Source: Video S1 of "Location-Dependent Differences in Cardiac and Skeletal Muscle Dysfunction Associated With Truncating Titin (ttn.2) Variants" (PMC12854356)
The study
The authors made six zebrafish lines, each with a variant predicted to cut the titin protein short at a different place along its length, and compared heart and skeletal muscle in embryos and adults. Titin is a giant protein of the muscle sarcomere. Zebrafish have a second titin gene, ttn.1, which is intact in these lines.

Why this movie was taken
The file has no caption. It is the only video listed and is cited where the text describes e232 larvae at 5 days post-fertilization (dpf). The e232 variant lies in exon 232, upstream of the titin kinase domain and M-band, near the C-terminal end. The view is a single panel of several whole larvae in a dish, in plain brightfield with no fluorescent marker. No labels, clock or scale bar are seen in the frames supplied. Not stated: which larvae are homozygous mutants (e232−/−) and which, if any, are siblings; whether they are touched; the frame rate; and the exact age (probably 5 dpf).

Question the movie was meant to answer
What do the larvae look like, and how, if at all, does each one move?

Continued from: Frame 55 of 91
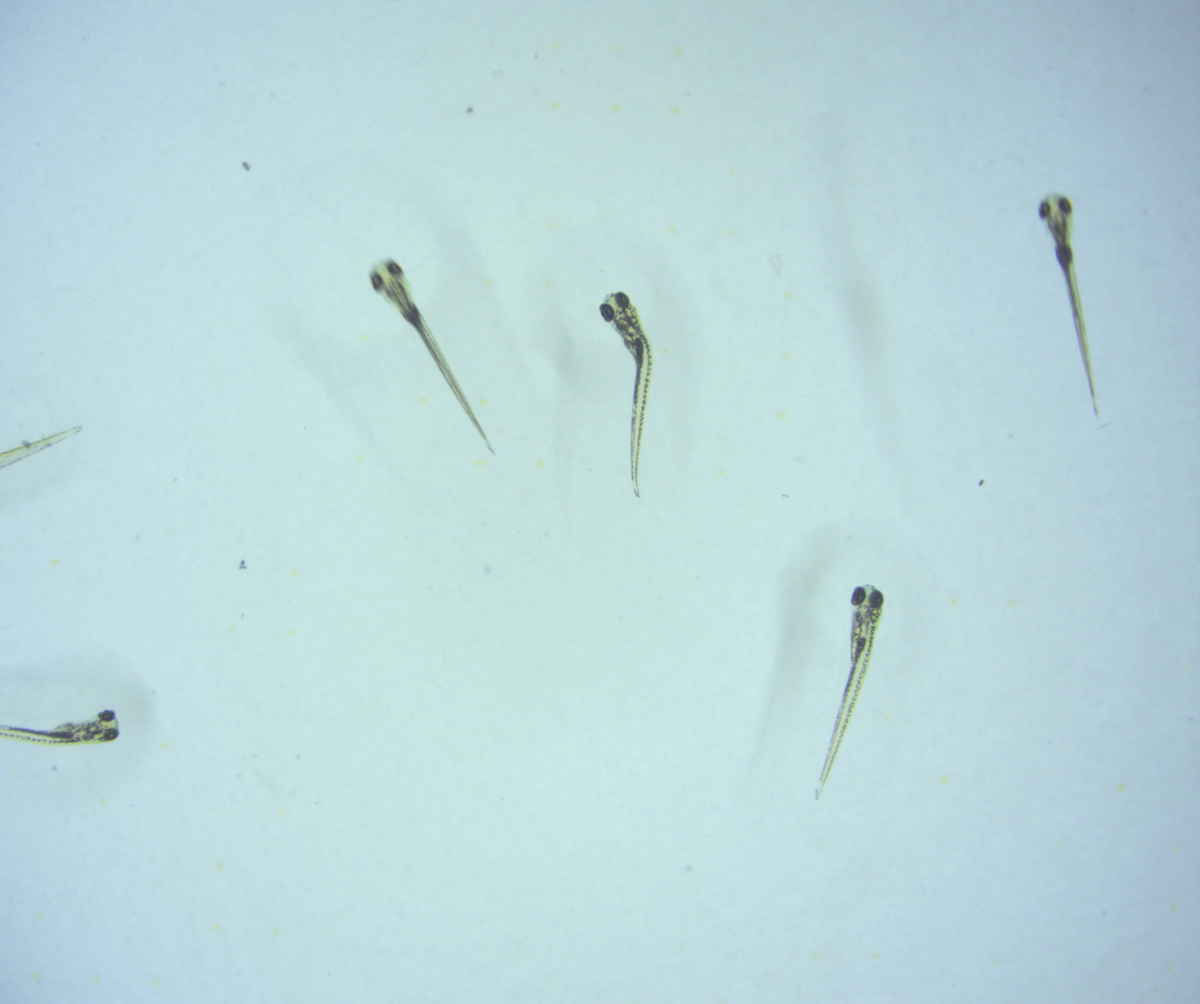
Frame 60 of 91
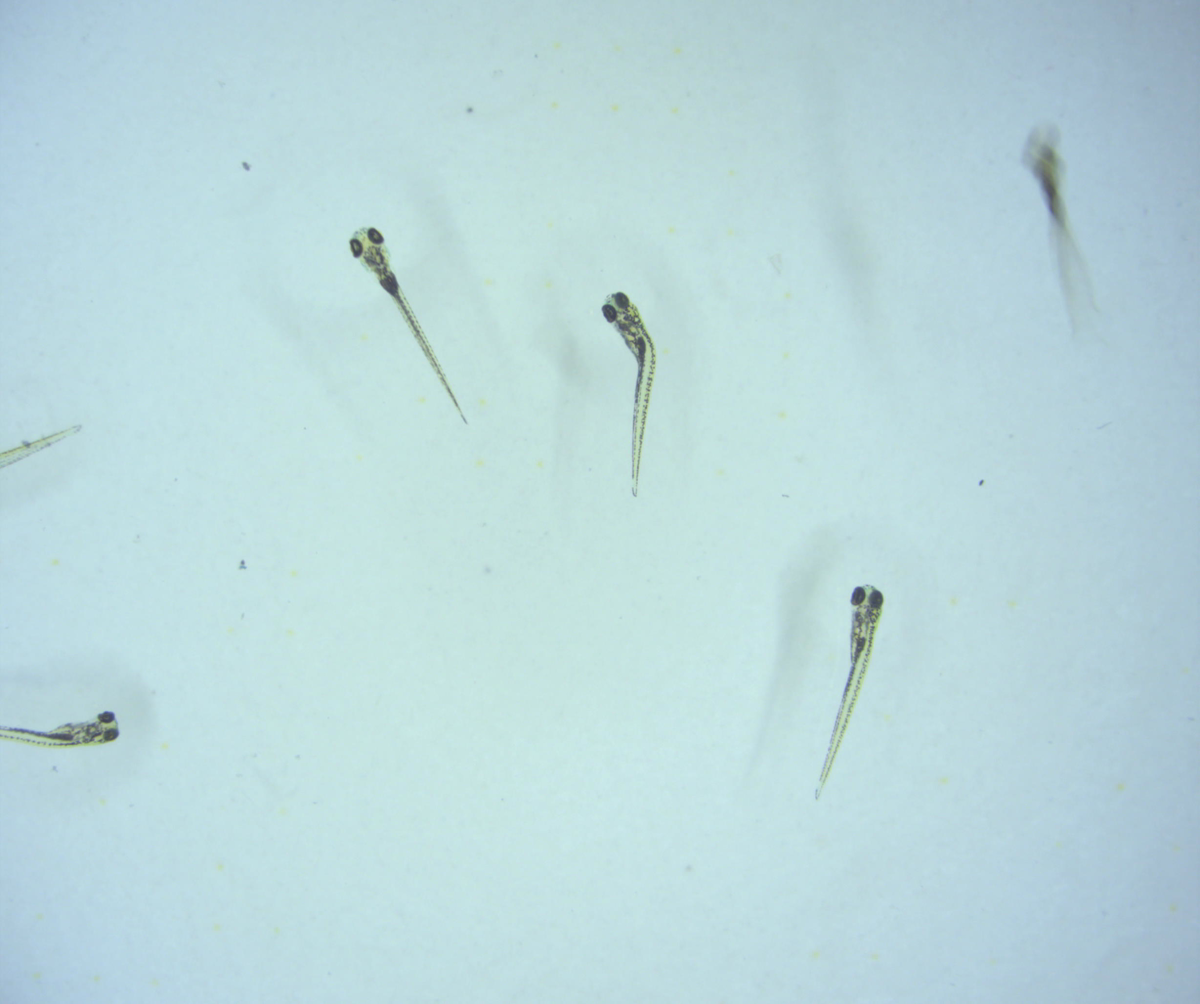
The lower swimmer, now well past the rolled larva, fires its trunk muscle again after almost coming to rest. It glides upright and straight in tiny, shrinking steps through frame 59; by frame 60 it has advanced about a quarter of a body length, its head smears sideways and its tail splits into two outlines, so the myotomes are alternating. Its heading barely changes, so the two sides probably contract about equally, unlike in the turning bouts. By these notes it is at least its sixth bout, with starts roughly 8 to 13 frames apart. Such regularity fits spontaneous brain drive to the spinal circuit, and muscle that still answers it without obvious fatigue.

The upper swimmer coasts about a sixth of a body length and nearly stops, so this start is solo. The bent larva stays quiet with its curve intact, but it sinks back: its eyes draw together in the view, so the small righting won at frames 53-55 is largely lost within a few frames. Its muscle, or its balance system, can tip the body up briefly but does not hold it there. The rolled larva remains motionless.

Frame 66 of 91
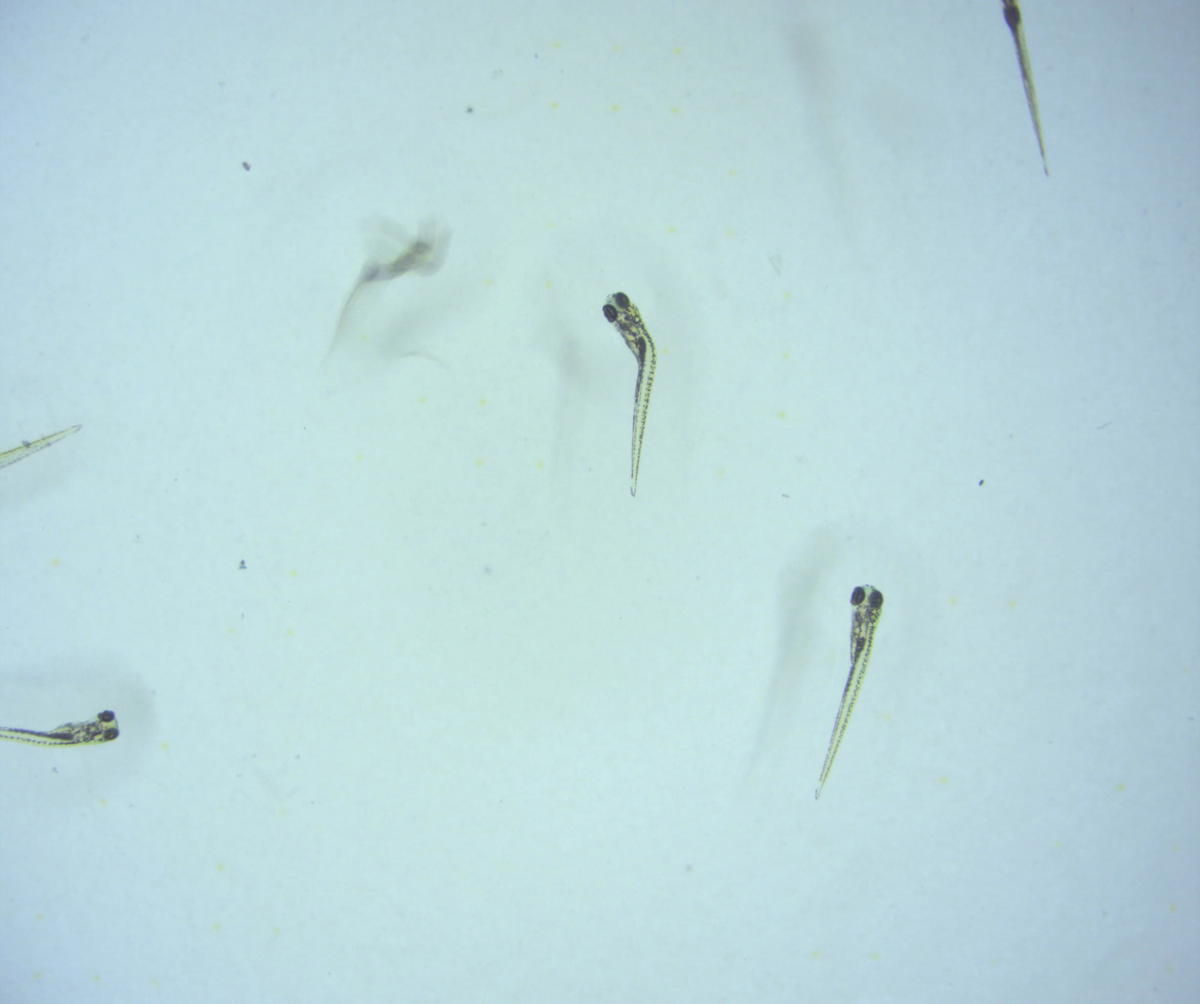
The upper swimmer ends a pause of about 14 frames with a strong right turn toward the side where the bent larva lies. It drifts only slightly, upright and straight, through frame 65. By frame 66 its body has swung roughly 60 to 90 degrees to its own right, with the head smeared through several positions and faint, separate traces of the tail. Its right myotomes probably contracted first and hardest, with other strokes following in the same exposure. Its earlier turns were smaller, so its muscle can also produce a large reorientation. Its bout starts have been 9 to 17 frames apart, a spacing that fits spontaneous drive, although a spontaneous turn and a startle still look alike.

The lower swimmer drives its tail to both sides through about frame 61, then relaxes and coasts in shrinking steps, its head leaving view.

The bent larva stays sharp for six frames after that bout began, so a strong bout some two body lengths away does not reliably set it off. Its twitch beside a similarly distant bout at frame 51 may therefore have been chance. The rolled larva is still motionless.

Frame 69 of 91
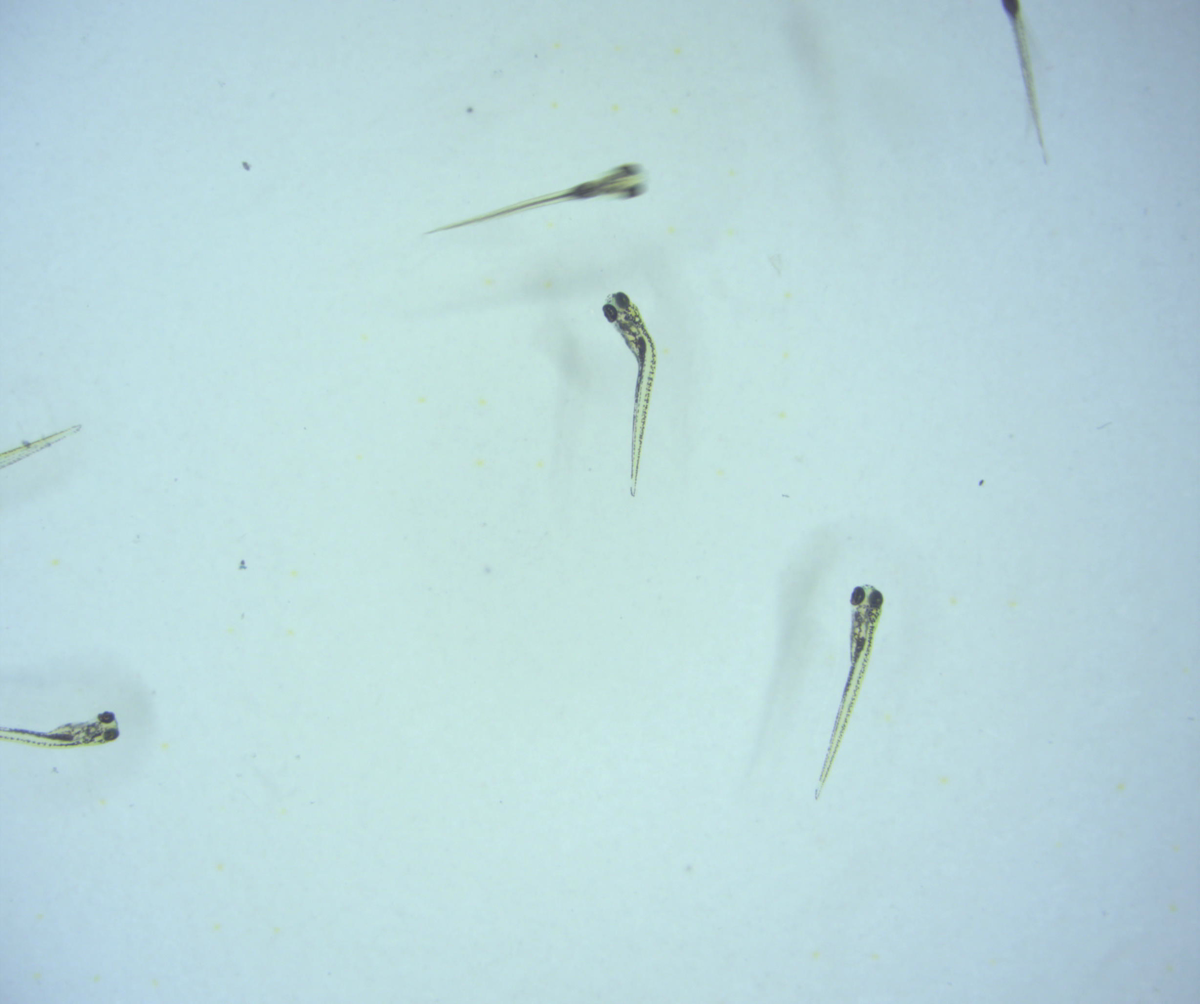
The upper swimmer converts its sharp right turn into a sustained forward bout, its spinal circuit keeping left and right myotomes alternating through frames 67 and 68. Its tail fans to both sides in each, and it gains roughly 0.4 body length per frame; by frame 69 the tail is one straight streak and the advance has about halved, so it has probably stopped beating and is gliding. A large turn thus costs it little thrust.

Its path crosses ahead of the bent larva's snout, about half a body length away, yet that fish stays sharp and motionless three frames after the bout began. Together with its self-started effort at frame 51, this suggests that a neighbour's flow is neither necessary nor sufficient to move it, although this wake may be too distant or too high in the water to be a fair test.

The lower swimmer's tail blurs and shifts headward at frame 69, probably starting another bout, nine frames after its last. The rolled larva remains still.

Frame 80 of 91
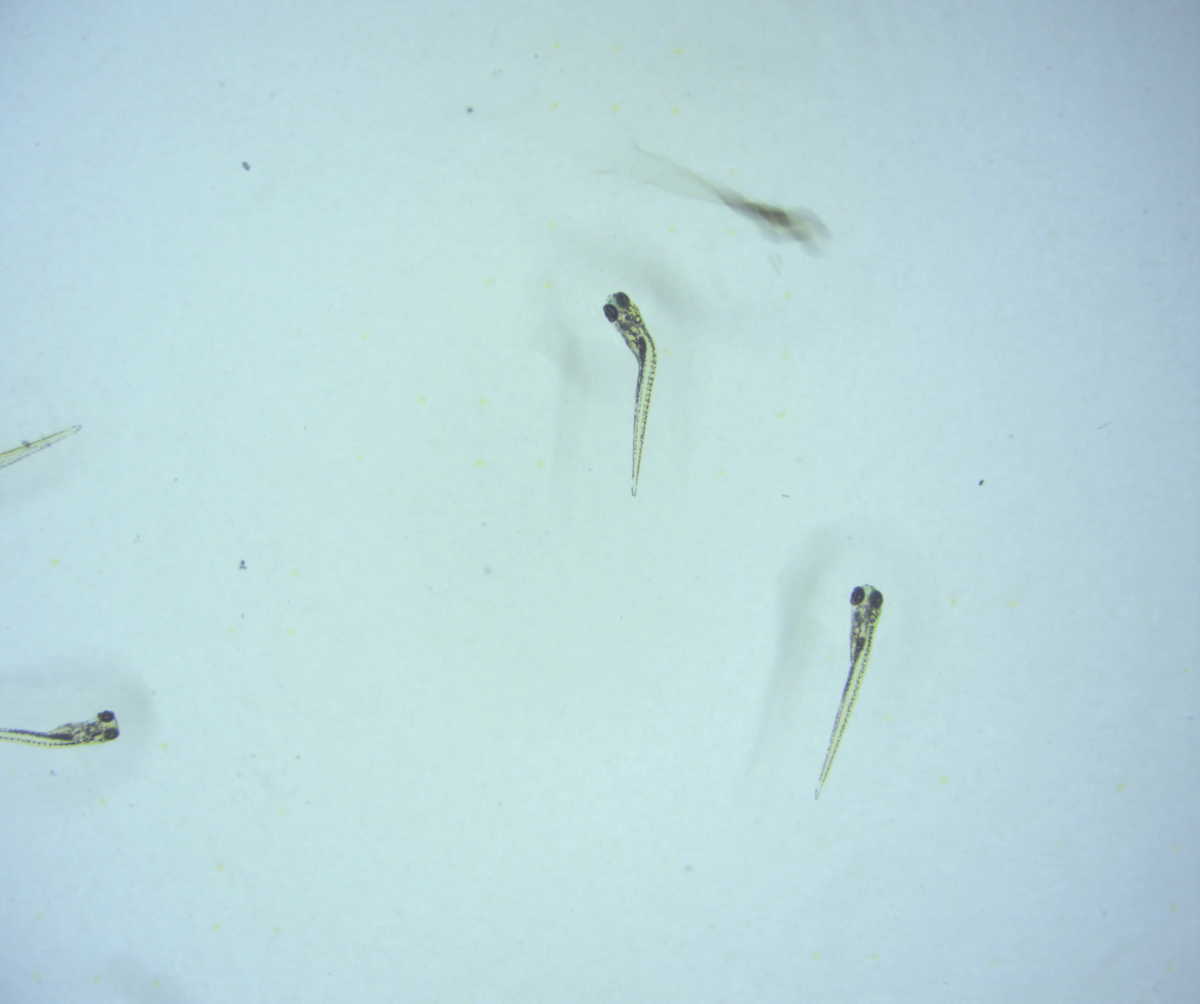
The upper swimmer relaxes its trunk muscle, glides to near rest, then fires another turning bout. Through frame 78 its body stays straight and upright while it advances about 0.3 body length in steadily shrinking steps, confirming the glide suspected at frame 69. The bout begins at frame 79; by frame 80 the fish has swung about 30 degrees to its own right and moved forward roughly 0.7 body length. Its head is smeared and its tail fans broadly, with most of the turn made in the first frame, which fits stronger right-side contraction at the start, then alternating strokes. This bout comes about 13 frames after the last, so its brain still triggers swimming and its myotomes still respond without obvious fatigue.

The lower swimmer has left view by about frame 72, supporting the bout suspected at frame 69.

The bent larva makes no visible effort and its neck bend holds, so its own movements look rare. The new bout is too recent to show whether this wake moves it. The rolled larva also stays still; rest and weakness remain unresolved.

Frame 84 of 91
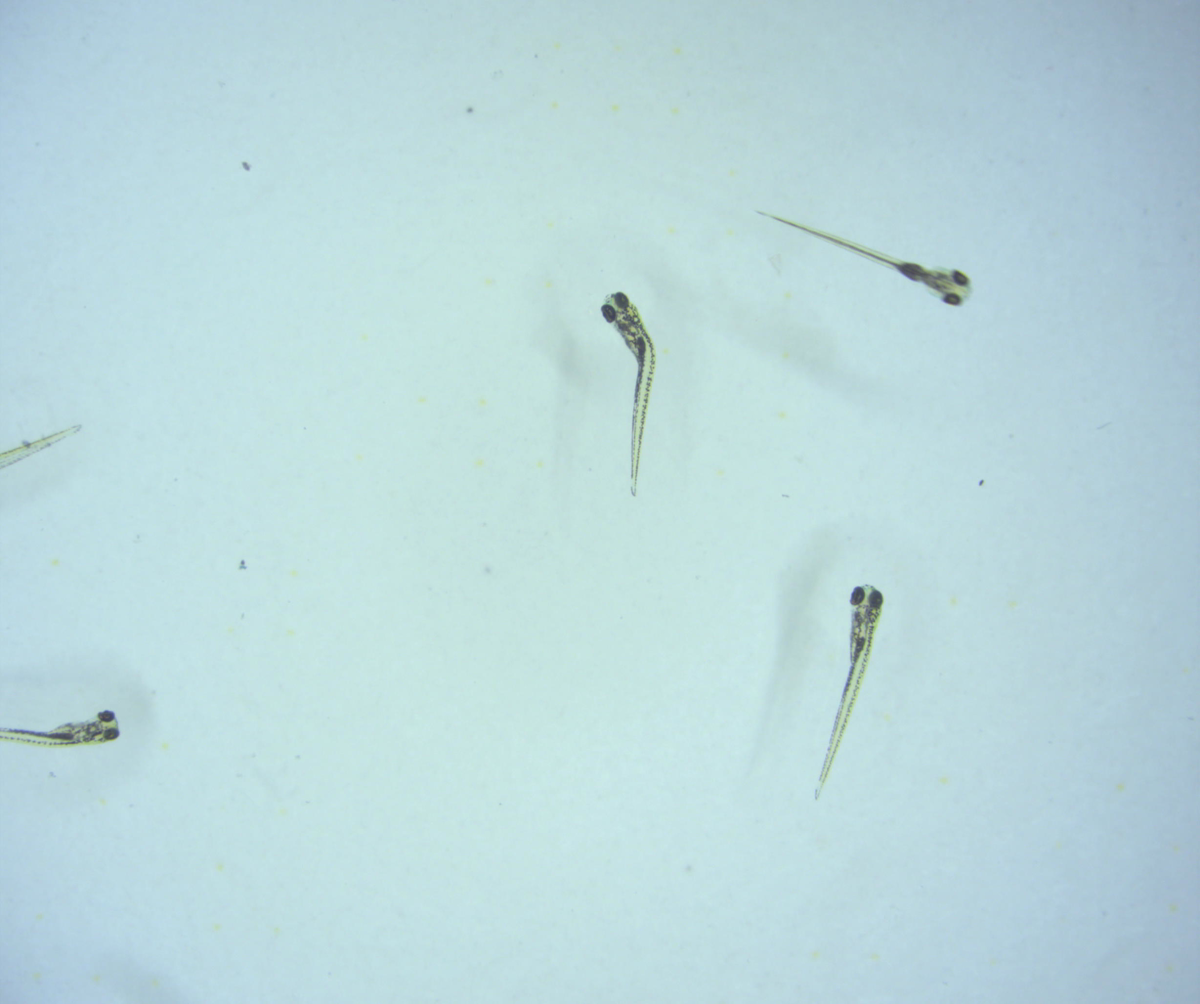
The upper swimmer finishes its turning bout by switching off spinal swimming drive, so its myotomes relax and its stiff body coasts. In frame 81 its tail still beats to both sides and it gains about 0.4 body length; from frame 82 the tail is a single straight line and each step shrinks, from roughly 0.17 to 0.06 body length. Its heading barely changes, so the right turn was confined to the opening strokes. It stays upright, and its shadow falls well away from its body, which suggests it rides high in the water, probably helped by an inflated swim bladder.

The bent larva stays sharp and still five frames after this bout began. This second nearby bout without a response further weakens the idea that a neighbour's wake drives its movements, but the swimmer's beats were ahead of its head and probably well above it. The rolled larva is also unchanged, its posture still unexplained.

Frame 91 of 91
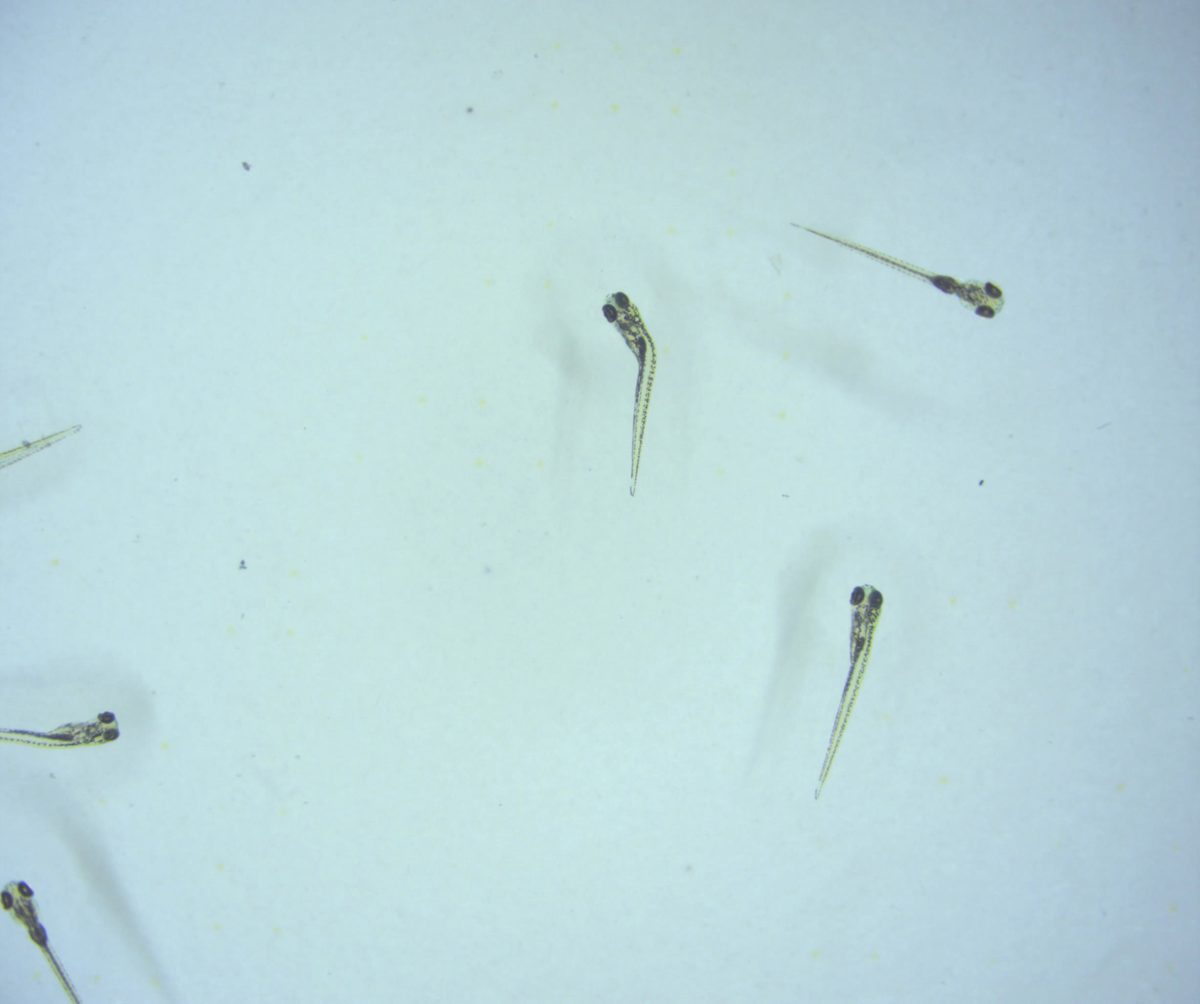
A strong swimmer comes into view beside the curved larva at the edge and coasts to rest; it is probably another capable larva, not the lower swimmer. That fish left on the far side of the view only about 15 frames earlier, more than six body lengths away, and its bouts and glides had averaged only about a tenth of a body length per frame. The newcomer is smeared along its path at frame 86, then sharp, upright and advancing in shrinking steps to frame 91, as expected when spinal drive stops and the myotomes relax into a glide. Its widely separated shadow suggests that it too rides high in the water. The upper swimmer stays straight and drifts about 0.15 body length, nearly stopping, with no new bout.

The bent larva has made no visible effort since about frame 54, and its neck bend persists. The rolled larva makes no swimming movement, its partial turn toward upright early in the movie being its only clear change. The curved larva at the edge does not react to the arrival.

The movie thus shows at least two, probably three, capable swimmers, one weak, intermittent mover, one that rolls without swimming and others that stay still. Reduced force from truncated titin could explain the weaker fish, but genotype is unstated, and without a clear touch, stillness cannot be called paralysis.

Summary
Larval swimming runs from brain and spinal circuits to left and right trunk myotomes, whose sarcomeres shorten alternately while titin keeps the filaments aligned. Two upright larvae used this system well. They started together at frame 10, then swam repeatedly in short bouts, gaining up to about 0.4-0.6 body length per frame, with glides between. Turns (frames 27, 43, 51, 66 and 79) began with uneven or one-sided contraction, and alternation then drove the fish forward. The bent larva made three brief, weak efforts (frames 29-30, 44-46 and 51-53) that together gained only about a quarter of a body length. The last began a frame before its neighbour moved, so wake did not start it. Each effort tipped it a little toward upright, and it then sank back. The rolled larva turned partway toward upright by frame 6 and slightly more by about frame 16, without swimming. The lower swimmer left by about frame 72; the fish entering at frame 86, on the opposite side, is probably another capable larva.

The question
The movie answers this partly. It shows the range of appearance and movement clearly: upright, straight larvae with a dark patch behind the head swim strongly (frames 11, 52, 66-69 and 79-81). A larva with a lasting bend behind the head makes brief, weak movements. A partly rolled larva and a curved one at the edge never swim in this clip. A longer version of the same recording adds that, before the clip starts, the rolled larva twitches its trunk, advances about a seventh of a body length and tips fully onto its side; its slow turn here is the recovery. It is therefore not paralysed. The curved larva stays still even when a swimmer later passes directly above it. Genotype is unstated, so the movie cannot assign these behaviours to e232−/− fish. In other work, homozygous truncations near the C-terminal end of this titin gene cause severe skeletal myopathy, and one such line moves less (PMC7912658), so the weak fish could be mutants. Rest, low motor drive, poor balance or injury remain possible. No touch is seen, so touch-evoked movement is untested.

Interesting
1. The swimmers carry a rounded dark patch, probably an inflated swim bladder, and often cast distant shadows; the bent and rolled larvae show neither clearly. Larvae fill the bladder by swimming to the surface for air (PMC10281257), so weak muscle could prevent filling, and lack of buoyancy could worsen rolling. Confidence is moderate; side-view imaging, depth tracking and genotyping would test it.

2. The bent larva's bend sits near the swim bladder and is concave toward its upper flank. Tilted wild-type larvae right themselves with a bend of this kind, and it persists when the bladder is deflated and they cannot recover (PMC10006170). The held bend could therefore be a balance reflex that fails to right the fish, although it looks larger than the slight bend described there. Regional muscle damage or skeletal deformity are alternatives. Confidence is high for the persistence, low for the cause; anaesthesia, bladder imaging and sarcomere staining could separate these.

3. The bent larva moved when a neighbour was close at frames 29 and 44, but at 51 it moved first, in step with a distant bout, and bouts at 66 and 79 evoked nothing. Weak spontaneous drive, or a cue shared by several fish, now fits better than wake alone. Confidence is low to moderate; controlled water pulses, vibration and motor nerve recordings would distinguish sensing, drive and passive sway.

